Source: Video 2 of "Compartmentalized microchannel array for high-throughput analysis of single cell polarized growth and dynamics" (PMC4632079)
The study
The authors built a PDMS microfluidic chip that traps single conidia (spores) of the filamentous fungus Neurospora crassa and confines each hypha to its own channel, and used it to follow hyphal growth, nuclei and gene expression.

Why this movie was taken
It examines local nuclear behaviour at high magnification in an apical compartment; a companion movie covers subapical compartments. Strain NMF617 expresses histone H1-RFP, which marks nuclei (shown white on black). The hypha grows in a channel 2.5 mm long, 10 µm wide and 10 µm high, fed by 10% glucose in Vogel's salts. Nuclear dynamics were imaged with a 63× oil objective and EMCCD camera, one image per second for 5 min. Single panel, no printed clock or scale bar. The first frame is fluorescence and the last is bright-field, showing the hypha and channel; when the switch happens is not stated. The direction of hyphal extension is not labelled in the frames.

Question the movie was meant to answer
How do nuclei in an apical compartment behave over a few minutes, in position, shape and arrangement?

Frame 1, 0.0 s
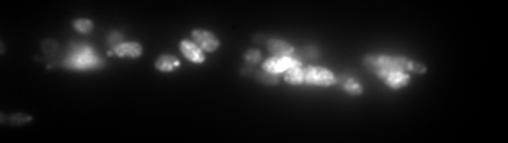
This Neurospora hypha is a syncytium: many nuclei share one cytoplasm within a tube that extends at its tip. In other work, cytoplasm flowing toward the tip through perforated septa carries nuclei in bulk, while microtubules and motors such as dynein adjust their individual positions. Turgor drives this growth, supported here by glucose and salts, and the channel keeps the hypha straight enough to follow. Histone H1-RFP binds chromatin, so each signal reports a nucleus while the cytoplasm and wall stay dark. One image per second should show whether apical nuclei travel together, jostle independently, deform or divide.

At the start, the compartment holds well over a dozen nuclei, unevenly arranged in clusters and loose pairs separated by nucleus-poor cytoplasm. Some are round and others are ovals mostly lying along the hypha, which hints at stretching by flow or motor pulling, though one still image cannot show force. Their mottled chromatin fills smooth outlines, so the sharper ones look like interphase nuclei; the bright dot on one may be condensed chromatin. Blurred nuclei lie at other depths, and overlap makes the clusters hard to count. The nucleus-free stretch beyond the last cluster could be the apical zone, but growth direction is not yet established.

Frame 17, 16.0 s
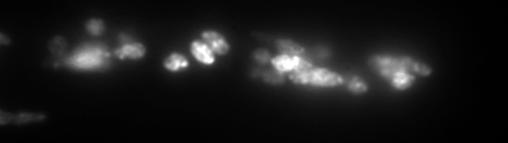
The nuclei are creeping along the hypha in the same direction, toward the nucleus-free end, but at unequal speeds. The nucleus near the upper edge, the tilted pair and the slender nuclei near the lower edge advance by up to about half a nuclear length in 16 s. Those in the two leading clusters move roughly half as far, and the oval beside the large blurred mass barely moves. Stage drift or uniform flow would move them all equally, so bulk flow, if it carries them, is probably combined with local drag, crowding or microtubule-based pulling. The shared direction strengthens the guess that the tip lies ahead, without proving it.

Nuclei also deform: the one with the bright dot becomes more compact as the dot draws closer to its body, and a faint nucleus behind the middle cluster tapers into a trailing point, as a pulled or sheared nucleus would. The tilted pair stays together, and no division is visible.

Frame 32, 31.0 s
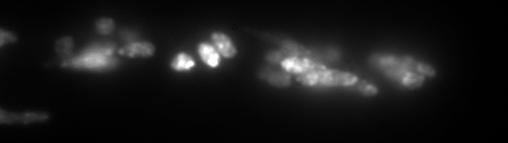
Nuclei keep drifting toward the nucleus-free end, but the ranking of speeds has changed. The middle cluster, which lagged before, now advances as far as the upper nucleus, nearly half a nuclear length. The oval beside the blurred mass, almost stationary earlier, now moves too, while the slender lower nuclei gain little after the first several seconds. Slow movement is therefore not a fixed property of a nucleus or its place, suggesting transient drag or attachment superimposed on shared flow.

The clusters also shear internally. In the leading one, a bright nucleus slides forward while the rear edge stays put. Behind the middle cluster, the tapered nucleus draws out into a long, thin tail whose end reaches slightly backward as the cluster advances. Passive flow alone would not easily explain that, so a rearward microtubule motor pull or a tether is probable.

The dotted nucleus draws its bright lobe further into its body, and one of the tilted pair turns steeper; they stay adjacent. No nucleus visibly divides.

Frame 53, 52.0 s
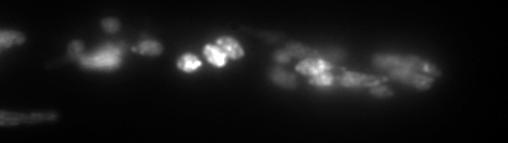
The middle cluster now overtakes the general forward creep: most of its nuclei advance roughly twice as far as the upper nucleus and tilted pair, while the rear of the leading cluster hardly moves. Nuclei are therefore crowding toward the front group. The middle cluster also loosens, with its bright rear nuclei bunching up as a gap opens between them and the slender nuclei ahead. Local forces on top of shared flow remain the likeliest explanation.

The nucleus with the long tail does not join this advance. It stays where it was, dim and out of focus, while the cluster pulls away from it by over half a diameter, and its tail still reaches back toward the tilted pair. A nucleus held from behind, by a tether or a microtubule motor, would behave this way.

The bright part of the blurred mass becomes blunter as it advances, but a fine process still trails behind it, so overlapping nuclei may be sliding apart rather than one recoiling. The dotted nucleus rounds up, as strain easing would allow. The oval nucleus carries a tiny bright dot at its rear; in Neurospora the centromeres gather in a single focus at the nuclear membrane (PMC9073679), so this could mark a point of microtubule attachment, though that is a guess. No division is visible.

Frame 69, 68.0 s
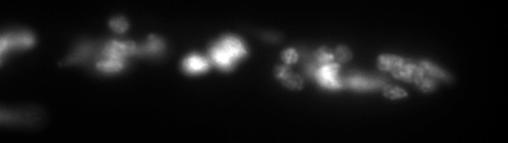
The slender nuclei near the lower edge have reversed: their leading end retreats by about a nuclear width from about 57 to 64 s, while the upper nuclei and the small nucleus under the leading cluster still advance. A minus-end pull, probably by dynein on microtubules, or a local return flow could do this; recoil is also possible, since their rear ends are out of view. A wide nucleus-free gap separates this file from the rest, and the chromatin label cannot show whether the two share one cytoplasm, so this is not yet proof of opposite movements within one stream.

The dim, tailed nucleus behind the middle cluster still holds its place as the tilted pair creeps toward it. The leading cluster lengthens as its foremost nucleus tapers forward while the rear hardly moves, and the dotted nucleus pushes its bright lobe out again.

Between 65 and 68 s the focal plane shifts, so the sudden rounding and merging of the bright nuclei is not biological. The new plane resolves the leading cluster into several closely packed, mottled nuclei, and the blurred mass into overlapping ones. No division is visible.

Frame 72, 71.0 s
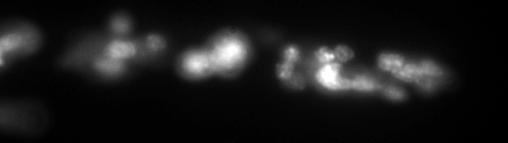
The nuclei barely change position over these three seconds, which fits the slow creep seen earlier: the small round nucleus beside the bright cluster and the upper nucleus keep their places to within a small fraction of a nuclear width. Most of the apparent change comes with a second focus shift between 69 and 70 s, so the swelling of the bright pair and the blunting of the leading cluster are not nuclear deformation.

The new plane shows how the syncytium packs nuclei through its depth. An oval nucleus in the rear cluster and the small one ahead of it sharpen, while the upper nucleus, the slender lower ones and the small one under the leading cluster blur. The oval has a histone-rich rim around a dimmer centre, possibly a nucleolus, which would suit an interphase nucleus. The slender nuclei's front edge now shifts with focus, but most of their earlier retreat came before 65 s while they were sharp, so that retreat stands. No division is visible.

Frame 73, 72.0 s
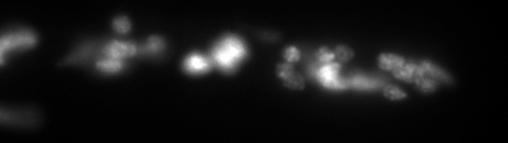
The nuclei hold their places over this second; the focal plane has moved again, so most apparent changes of shape are not biological. The upper nucleus and the small one under the leading cluster sharpen without shifting appreciably, while the small nucleus ahead of the rear cluster blurs, so these neighbours lie at different depths in the cytoplasm.

The foremost nucleus in the leading cluster again tapers toward the nucleus-free end, supporting my view that its blunting at 71 s was optical. The taper may reflect a forward pull or shear. The bright pair separates into two round bodies, and a round nucleus stands out at the rear of the middle cluster; one second is far too short for mitosis, so these are existing neighbours coming into focus, not daughters. A nucleus at the top of the middle cluster has a dim centre in both frames, possibly a nucleolus, consistent with interphase.

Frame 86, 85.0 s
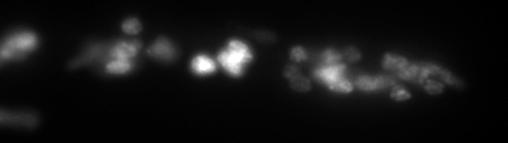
Shared creep toward the nucleus-free end continues, with rearward nuclei gaining on those ahead. The upper nucleus and the rear cluster beneath it advance by about half a nuclear diameter and the bright nuclei and leading clusters by about a third, while the rearmost bright nucleus and the slender lower file barely move.

The dim nucleus near the upper edge, between the bright nuclei and the middle cluster, goes the other way. It slips back by about a third of a diameter, toward the end that carries its thin tail, while the bright nuclei close on it. Opposite movement in the same file of nuclei is not stage drift or uniform flow; a rearward pull on the tail, probably by a microtubule motor, fits better. In the oomycete Phytophthora, most nuclei ride the stream while some stretch and stay put or move against it, and losing microtubules reduces such stretched nuclei (PMC6775453).

From 74 to 78 s, sharper focus shows the smaller bright nucleus as a pear with a dense chromatin spot at its forward end, and its larger neighbour as lobed, probably two overlapping nuclei, so my description of two round bodies was too simple. Their later rounding is largely defocus. The small nucleus ahead of the rear cluster travels with a tiny dot trailing behind it, perhaps its centromere cluster. No nucleus visibly divides.

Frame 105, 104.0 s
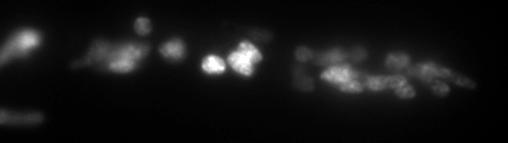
Forward creep continues, but nuclei of the same cluster now separate as they move. The upper nucleus, the small one ahead of the rear cluster and the bright group all advance by about half a nuclear diameter or slightly more. The rear cluster, the rearmost bright nucleus and the slender lower file gain only about half as much or less. The dim, tailed nucleus gains nothing and slips back slightly, so the bright group begins to draw level with it. Fast, slow and reversing nuclei are near neighbours, so crowding at the front cannot be the whole brake; local drag or microtubule attachment is probable. The foremost nucleus's slender point advances further than the cluster behind it, as if it were being drawn out.

A focus change near 91 s restores detail. The smaller bright nucleus again shows its dense spot, which keeps to its forward end through 104 s. A centromere-rich patch being pulled from the front would look like this, but that is a guess. The larger body keeps a deep cleft, supporting overlapping nuclei rather than division. The tail on the rearmost bright nucleus appears largely with the refocus, so stretching is uncertain.

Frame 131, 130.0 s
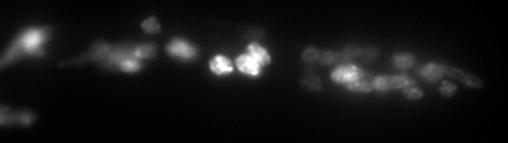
Opposite movements now show clearly within the main file of nuclei. Most nuclei, from the upper one to the foremost, advance by a similar third to half of a nuclear diameter, as shared flow would produce. Meanwhile the rear cluster's thin tail lengthens backward by over half a diameter as its bright nucleus moves forward, and the dim nucleus beside the bright group creeps back a little more, so that the group now passes it. A rearward pull, probably by dynein on microtubules, fits both; local return flow or a tether remains possible. The slender lower file also draws its front end back by about half a diameter, fastest after 117 s, but it lies apart from the others and may not share their cytoplasm. All these changes are gradual and not tied to a focus jump.

Nuclei are also drawn out forward. The smaller bright nucleus extends its dense chromatin spot into a short beak, and the rearmost bright nucleus develops a forward point. Leading spindle pole bodies could produce this, but they are unlabelled. The larger bright body opens along its cleft as its two parts shift, supporting overlapping nuclei. No division is visible.

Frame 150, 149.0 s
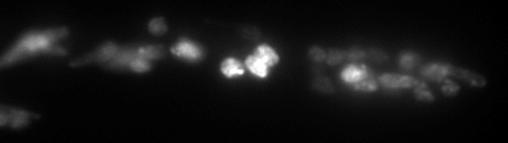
The rear cluster's thin tail now moves forward by about half a nuclear diameter, keeping pace with its bright nucleus instead of stretching further behind. Whatever held it, perhaps a dynein pull or a tether, has eased or is being carried along. The dim nucleus near the upper edge has nearly stopped its retreat, more than half a diameter behind where it began, and the bright group moves past it. That group advances by about half a diameter, but the foremost nuclei gain much less, so the leading cluster is compacting. Slow bulk flow with local resistance near the front would explain this.

The rearmost bright nucleus draws out into two forward prongs, visible by about 136 s and advancing well beyond its body's slower creep. Two separate pulls on one nucleus could produce them, but two overlapping nuclei sliding apart is equally possible. The smaller bright nucleus keeps its dense beak at the front throughout, so this polarity lasts, consistent with a leading spindle pole body, though that remains unlabelled.

The slender lower nuclei have nearly stopped retreating; the fine forward point they gain after 146 s may partly reflect focus. No division is visible.

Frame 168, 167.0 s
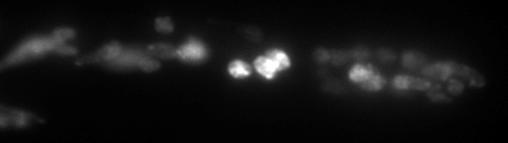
The leading cluster is compacting further: its foremost nucleus makes no net advance, while nuclei along the cluster's lower side slide forward by over half a nuclear diameter and pack in behind it. The upper nucleus, the rear cluster and the bright group creep on by about a third to half, while the dim nucleus near the upper edge holds its place as they pass. Shared flow running into resistance near the front still fits best, though what holds the foremost nucleus is unseen.

The larger bright body swings into line with the hypha as its forward part slides ahead of its rear part, as two overlapping nuclei realigning in flow would. Its smaller neighbour's dense beak gradually shortens into the body, so that polarity is less fixed than I suggested; a relaxing pull or a turning nucleus could explain it.

The upper prong of the rearmost bright nucleus rounds into a knob, favouring a second nucleus. The slender lower nuclei edge forward until about 155 s, then pause. One front nucleus now shows a rim around a dim centre, possibly a nucleolus revealed by focus. No division is visible.

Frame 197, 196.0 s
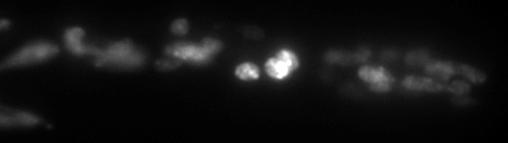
The rear of the compartment now moves fastest. The upper nucleus advances by nearly a full diameter, about twice as far as the bright group, while the foremost nucleus again makes no net headway and the dim nucleus near the upper edge still holds its place. Another nucleus enters from behind along the same upper side, clear by 196 s, so supply toward the front continues.

Neighbours also come apart. The forked prongs separate from the elongated nucleus behind them by about 182 s as a single curved nucleus, so they belonged to a second nucleus; a small, faint nucleus likewise leaves the blurred mass's front. Shear between unequally carried neighbours would do this, and the gradual sliding gives no sign of division.

The slender lower nuclei send a fine point forward until about 186–191 s, then withdraw roughly half that extension by 196 s, leaving a small dot at its tip. A motor pull at the spindle pole body that releases, followed by recoil, is plausible but unlabelled. The larger bright body turns steeper as its rear nucleus catches up, reversing its earlier alignment.

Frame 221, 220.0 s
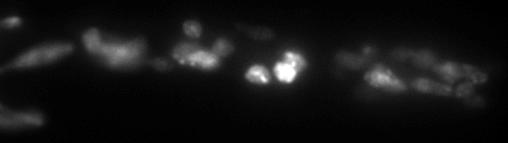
Shared creep still carries most nuclei forward: the curved nucleus and the elongated one behind it advance by nearly a full diameter, the upper nucleus by about two-thirds and the bright group by about half or less. The dim nucleus near the upper edge, held since about 140 s, now joins them and gains about half a diameter, so whatever held it has let go. The blurred mass's front stays put, so the curved nucleus closes on it, and the foremost nucleus again holds nearly still. Flow past locally held nuclei would produce this jam.

The faint nucleus that had left the blurred mass's front instead turns back after about 204 s, slipping rearward by nearly half a diameter beneath the advancing cluster. This is a second nucleus reversing within the main file. Dynein pull or local return flow is plausible, though its dimming suggests some of the change is depth. The slender lower nuclei lose their front point by about 204 s and stay blunt, as after a released pull.

The smaller bright nucleus regains its dense forward spot, briefly as a distinct bead around 208–212 s and then as a short bar. That partly restores the lasting polarity I had doubted. The leading cluster's brightest nucleus tapers forward. No division is visible.

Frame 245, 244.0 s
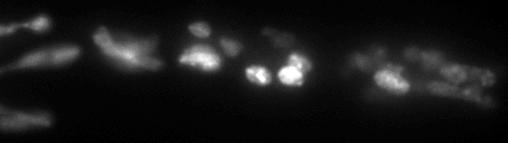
The rear still supplies nuclei fastest: the recently entered nucleus along the upper side advances steadily by about one and a half diameters, while the upper nucleus ahead of it gains less than half. The newcomer trails a thin, beaded strand toward chromatin behind it. Drag on a nucleus held at its rear, or a stretched follower, would produce this.

The dim nucleus near the upper edge, which had retreated and then stalled, now runs forward by nearly a diameter, faster than the bright group beside it, so its hold was temporary. The foremost nuclei, almost still since about 145 s, also creep forward by a third to half a diameter, as do the slender lower nuclei, mostly after 232 s. Resistance at the front is therefore temporary too. The smaller bright nucleus, by contrast, makes almost no net progress.

The elongated nucleus behind the curved one develops a dim gap as its front slides forward and its rear stays put. It is probably two nuclei end to end, correcting my single-nucleus reading; blur leaves division possible, but no condensed chromatin is evident. The blurred mass now meets the faint nucleus ahead in a continuous point, through overlap or stretching.

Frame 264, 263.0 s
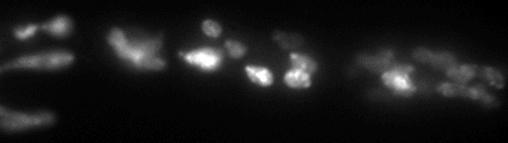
Nuclei at the rear now move in opposite directions within about two diameters of each other. The newcomer along the upper side advances by about one diameter, while the tapered nucleus below it draws its front back by roughly a third of its width, fastest in the first few seconds, and swings into line with the hypha. A rearward pull, probably by dynein, or recoil fits better than flow alone.

The newcomer's beaded trail proves to be a compact nucleus joined by a thin strand and advancing with it at near-constant spacing, so my idea of a rear held in place now looks wrong. A stretched chromatin link is likely; a late division bridge remains possible, but no separation is seen.

The forked body compacts as its rear catches up with its front. The bright nucleus ahead keeps a dotted rear point almost fixed, as if tethered, while the upper nucleus beside it advances by half a diameter. The foremost nuclei gain nearly as much, so resistance now lies mainly mid-compartment.

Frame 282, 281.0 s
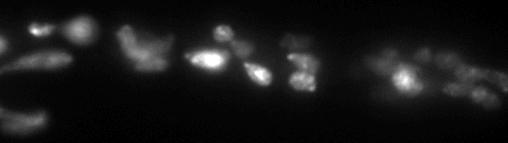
The newcomer along the upper side advances by about a full diameter and another nucleus appears behind it from about 275 s, while the tapered nucleus beneath has nearly stopped. Within the main file the rearward movement has therefore faded to a stall, as when a pull and the forward flow balance. The slender lower nuclei steadily draw their front back by about half a width, but they lie apart from the others and may answer to a different flow.

The newcomer outpaces its compact follower, so their centres separate slightly and the strand fades, revising my near-constant spacing. A stretched link thinning or breaking, or a late division bridge, would look like this, but the newcomer is going out of focus and break or division is unproven.

The bright nucleus's dotted rear point now advances with its body, so any tether there was temporary or mobile. The smaller bright nucleus just ahead holds still while the upper nucleus passes by over half a diameter. The foremost nuclei creep on by roughly a third, beginning to leave view.

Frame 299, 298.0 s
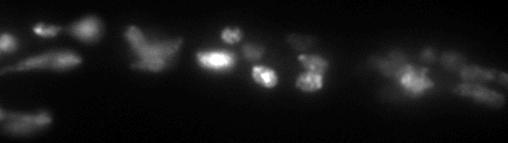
Nearly all nuclei now move forward together, by roughly a quarter to a half of a diameter, and the tapered nucleus at the rear resumes its advance, so opposite movement in the main file has ended. The slender lower nuclei, set apart from the rest, regain a little ground too, mostly in the last several seconds. Shared cytoplasmic flow probably dominates while rearward pulls have eased; stage drift alone could add a common shift, but unequal gains remain.

Strain also relaxes. The bright nucleus's dotted rear point advances faster than its front and is drawn into a blunt, dimmer shoulder by about 295 s, and the smaller bright nucleus, moving again, blunts its thin rear point by 298 s. Both look like recoil after a tether or motor pull releases, though turning could contribute.

The newcomer and its follower keep nearly constant spacing with a faint connection, so my suggestion that their link was breaking is weakened. Blurring of the foremost nuclei is probably focus. No division is visible.

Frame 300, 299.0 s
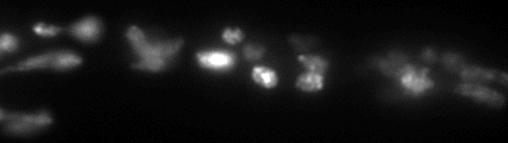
The nuclei barely change in this second. The upper nucleus and the faint one just ahead of it edge forward by only a few percent of a diameter, while the two bright nuclei beside them and the nuclei at the rear hold almost still. That fits slow shared creep, but one second is too short to separate flow from motor pulling, and no new reversal or division is visible.

The steady shapes do help in reading the chromatin. The upper nucleus keeps a notch in its histone signal, and the smaller bright nucleus keeps its dense patch beside a dimmer area; the dim regions could be nucleoli, which would suit interphase, though neither is labelled. The larger bright nucleus still carries its dimmer rear shoulder, so the recoil of its rear point is incomplete.

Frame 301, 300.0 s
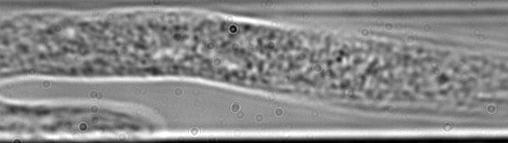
The main hypha fills most of the channel with dense, granular cytoplasm, and a second, thinner hypha with a rounded tip lies below it. The switch to bright-field reveals this; it is not a cellular change, and nuclear movement cannot be followed across it. The clear gap between the two closes at the rear edge, so the lower one is probably a lateral branch pointing forward, which supports forward growth.

The slender lower nuclei lie in that separate hypha, so their reversals reflect flow or motor pulling in the branch and say nothing about the main cytoplasm. The dim nucleus that retreated along the upper edge, the faint one that turned back, the tapered nucleus and the rear cluster's tail all lie in the main hypha, so the evidence for rearward pulls there survives.

The branch's nuclei stop about 9 µm short of its tip, taking the 10 µm channel as the scale. In N. crassa the nuclei nearest a growing tip are usually about 12 µm behind it (PMC5133687), so a nucleus-free apical zone is the likely reason. The main hypha continues out of view with no tip or obvious septum, so the nucleus-free stretch ahead at the start was not its visible apex.

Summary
The main Neurospora hypha is a syncytium whose nuclei share one cytoplasm and mostly creep forward at unequal speeds. From 0 to 244 s, the upper nucleus advances five to six diameters, the bright group about four and the foremost nuclei about three. With the 10 µm channel as scale this is roughly 2 µm per minute, similar to the advance of the hyphal tip in the companion movie, so it suits slow bulk flow feeding growth, plus local drag and motor pulling; none of these is labelled. The middle cluster closes on the leading one by 149 s, and the front holds nearly still from about 145 to 225 s before moving again. New nuclei enter from behind by 196 and 275 s.

Not every nucleus goes forward. A dim nucleus with a rearward tail stands still to about 68 s, slips back by almost a diameter until about 140 s, holds until about 200 s, then runs forward. The rear cluster's tail (104–130 s), a faint nucleus (after 204 s) and the tapered nucleus's front (244–263 s) also move back briefly. Focus shifts (65–72 s, about 91 s) mimic some shape changes. Bright-field at 300 s shows a thinner hypha, probably a lateral branch, holding the slender nuclei; their reversals belong there.

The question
The movie answers this partly. Position is clearest: main-hypha nuclei shift forward together but unequally, as 0, 71, 149 and 244 s show, with near-uniform movement at 281–298 s, and a few stall or reverse while neighbours pass them. Arrangement changes from separate clusters at 0 s to a merged front group by 149 s, while the bright group stays together and the gap ahead of it widens. Nuclei range from round to elongated; tapering and recovery are gradual at 130–149 s and 263–298 s, but blur and overlap limit shape readings. No division is confirmed. The main tip is out of view, so distance to the apex, and what drives movement, stay unresolved; 300 s supplies the anatomy.

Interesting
First, the dim nucleus moves against the general stream for over a minute, toward the end drawn into a tail. In the oomycete Phytophthora, some stretched nuclei stay put or move against the flow, with a centrosome protein at their leading end, and losing microtubules reduces such behaviour (PMC6775453). I am fairly sure of the movement, less so of its exact size because the nucleus is out of focus, and unsure of the cause. Labelling the spindle pole body and microtubules, then inhibiting dynein, would test it.

Second, the nucleus that carries the bright dot at 0 s becomes the later "smaller bright nucleus" and often has dense chromatin at its forward end (0, about 91–149 and 208–220 s). Neurospora centromeres gather in one focus at the nuclear membrane (PMC9073679), so this could be that cluster at a leading spindle pole body. I am moderately sure of the polarity; labelling centromeres would tell.

Third, a thin beaded strand links the newcomer to its follower at 244–298 s. It could be stretched chromatin, a late division bridge or overlap. I am confident they travel together, not that they are joined; a nuclear-envelope marker with z-stacks would tell.

Fourth, the branch's nuclei gain only about one diameter by 244 s, with reversals, and stop short of its tip. The branch may draw less flow, or motors may restrain its nuclei. Tracking cytoplasmic particles in both hyphae, with and without microtubule depolymerisation, would separate these.

